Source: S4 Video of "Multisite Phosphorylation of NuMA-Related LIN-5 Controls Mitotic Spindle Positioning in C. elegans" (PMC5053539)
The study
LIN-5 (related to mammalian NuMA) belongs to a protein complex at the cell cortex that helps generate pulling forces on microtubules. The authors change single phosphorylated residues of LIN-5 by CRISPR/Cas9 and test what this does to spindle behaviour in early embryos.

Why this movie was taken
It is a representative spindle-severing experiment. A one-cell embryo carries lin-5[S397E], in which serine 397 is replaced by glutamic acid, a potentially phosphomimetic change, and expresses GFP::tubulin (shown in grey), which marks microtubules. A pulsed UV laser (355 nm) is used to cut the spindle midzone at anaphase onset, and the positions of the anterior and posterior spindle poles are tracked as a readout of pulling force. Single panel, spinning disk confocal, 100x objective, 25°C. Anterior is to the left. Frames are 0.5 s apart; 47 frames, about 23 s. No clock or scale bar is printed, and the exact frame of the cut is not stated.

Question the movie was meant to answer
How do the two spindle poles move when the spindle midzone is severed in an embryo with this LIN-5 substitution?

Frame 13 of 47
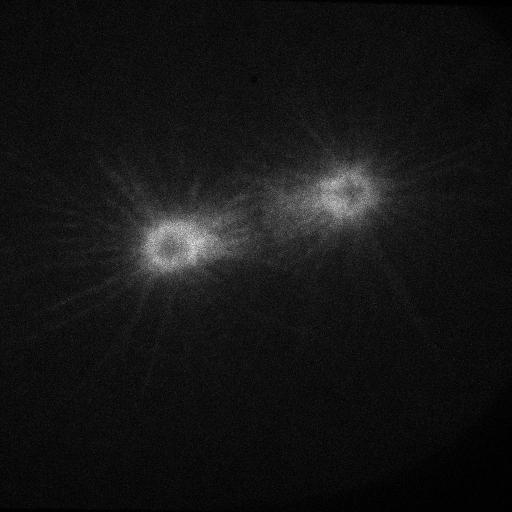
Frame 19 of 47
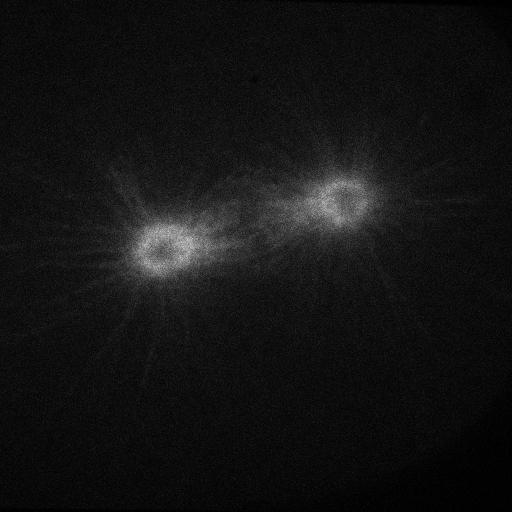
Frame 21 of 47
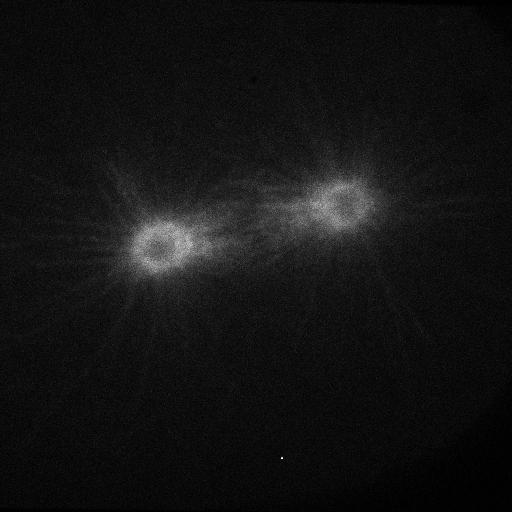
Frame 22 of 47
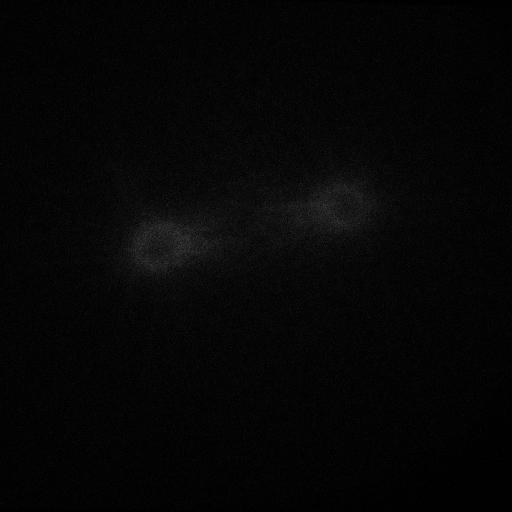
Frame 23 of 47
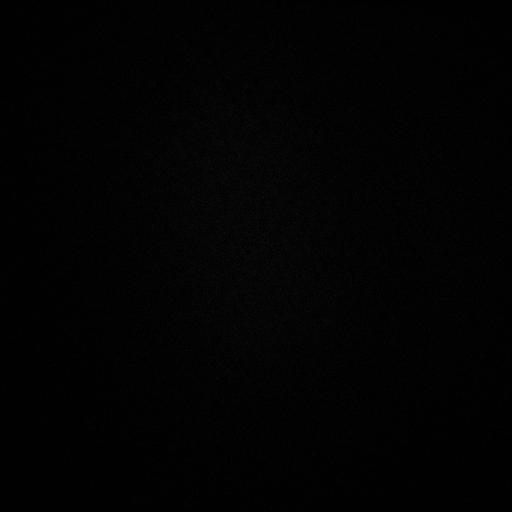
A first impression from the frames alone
The posterior aster's sideways swing seems to run through the cut without resetting, at a steady rhythm of about 10 s per half-swing. Seen: the posterior pole reaches one sideways extreme near frames 13-14, moves smoothly through frames 21-25 (cut included), and turns near frames 33-35. It is back at about its first extreme by frame 47 and still moving. The half-swing is thus about 10 s, and I see no jump or phase shift at severing beyond reading error. Established: models of rocking treat each aster as oscillating in its own field of cortical force generators, with the spindle adding coupling and stiffness. Inference: the rhythm may belong to the posterior aster and its cortex, so removing the link leaves the timing intact while axial force balance changes completely. This extends the notes, which reported the reversal but not a preserved rhythm. Caution: this is about 1.5 half-swings in one embryo.

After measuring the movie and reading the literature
Sideways aster swing continues after spindle cut
In one worm embryo whose dividing spindle was cut by laser, the rear aster kept drifting sideways and then turned once, but the movie is too short, and its sister movies too varied, to show that it kept its earlier rhythm.

The decisive test, full swings on both sides of the cut, cannot be run here: this movie holds no complete half-swing before the cut and none after it. The test that could be run, looking for a kept rhythm in the sister movies, came out against it in 0 of 5.

In the one-cell worm embryo the posterior spindle pole rocks from side to side in anaphase. What is seen in this single S397E embryo (1 of 1) is that the pole reaches a lateral extreme at frames 14-15, keeps its direction through the dark cut frames 22-24, turns once, and is back at its first level by frame 47. Tracking noise is about 0.4 px and edge drift a few pixels against a 28 px swing.

Several measurements go against a steady, undisturbed rhythm. The only complete half-swing contains the cut. At frame 47 the pole moves faster than at any other time, so the second half-swing is unfinished. Lateral velocity falls abruptly to about zero at frame 28, two seconds after the pole reappears. One sinusoid leaves residuals four times the tracking noise. The embryo axis cannot be fixed from the cropped outline; tilts from -6 to +10 degrees move the turn from frame 35 to 28, and turn the speed change at the cut from a 42% rise to a 33% fall.

Among the five other severing movies, only S659A,S662A keeps its direction and turns later at every tilt tried. T168S,T181S turns one to two seconds after the dark. S659E,S662D runs on for about twice its previous half-swing at two tilts but turns early at the third. Control and S397A depend on the axis. These are single embryos of different genotypes, with Fig 4E strains at 20°C, so they do not prove a reset either.

The best-supported reading is ordinary rocking already in progress, with the freed aster still in its lateral cortical pulling field. This is inference; no force was measured. The observed half-swing of 7.5-10.5 s includes the half-period of uncut embryos (56.8 mHz), and the paper finds normal oscillation in S397E. Models in the Grill 2005 line treat one pole and its cortex as enough to oscillate.

Fig 4, the S6 Fig table, S1 Table and the Methods passages give peak velocities and uncut amplitudes, not lateral phase. The classic severing papers could not be opened. What remains is one example of a sideways turn after severing, not evidence for a preserved clock.

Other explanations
1. Posterior clock with phase and period kept. For: 9.5 s half-swing and similar speed across the cut at tilt 0. Against: 0 of 5 sister movies, no complete swing on either side, poor sinusoid fit. About 0.07.
2. Cut-triggered redirection contributes to the turn. For: braking about 2 s after reappearance; turns within about 2 s of the dark in T168S,T181S (all tilts), control (tilt 10-20) and S659E,S662D (tilt 15). Against: S659A,S662A turns after about 7.5 s; no common delay. About 0.3, can coexist with rocking.
3. Axial escape leaking into the lateral reading. Moves the turn by 7 frames and changes the size and sign of the speed step, but removes neither extreme over tilts -6 to +10. Explains apparent regularity, not the motion. About 0.3 as a contributor.
4. Embryo drift or repeated frames. Edge drift is a few px against 28 px; no two consecutive frames identical. Below 0.05. Dropped frames in the dark gap are not excluded.

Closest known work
Nearest opened: PMC13712525 (passages), C. elegans rocking at 56.8 mHz from tracked centrosomes. Same: rhythm range. Differs: uncut spindles, spindle angle. What is left as new: one uncontrolled example of a lateral turn after severing.
PMC11297845 (passages): revisits the Grill 2005 model, one pole in 1D between two cortical generator sets; theory, no severing test. PMC13340844 (passages): posterior-pole frequency and centring rigidity; no severed-spindle phase in passages read. PMC7511230 (passages): ablation around centrosomes after elongation ended. PMC4557309: only reference-list hits for my words. PMC2924899 (passages): transverse oscillations in uncut embryos. Grill 2001/2003 and Pecreaux 2006 not opened, seen only as citations; prior reporting there is not excluded.

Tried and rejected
Drift as the cause. Duplicate frames (none). Ellipse fit to the cropped outline (angle not reliable, range of tilts used). Sinusoid fits before, after and across the cut (sub-fits unconstrained). Fixed turn delay across movies (not found). First T168S,T181S tracking failed (both markers on one pole), redone. My first draft said the speed was unchanged at the cut; that holds only in image-y and was corrected from the a check positions.

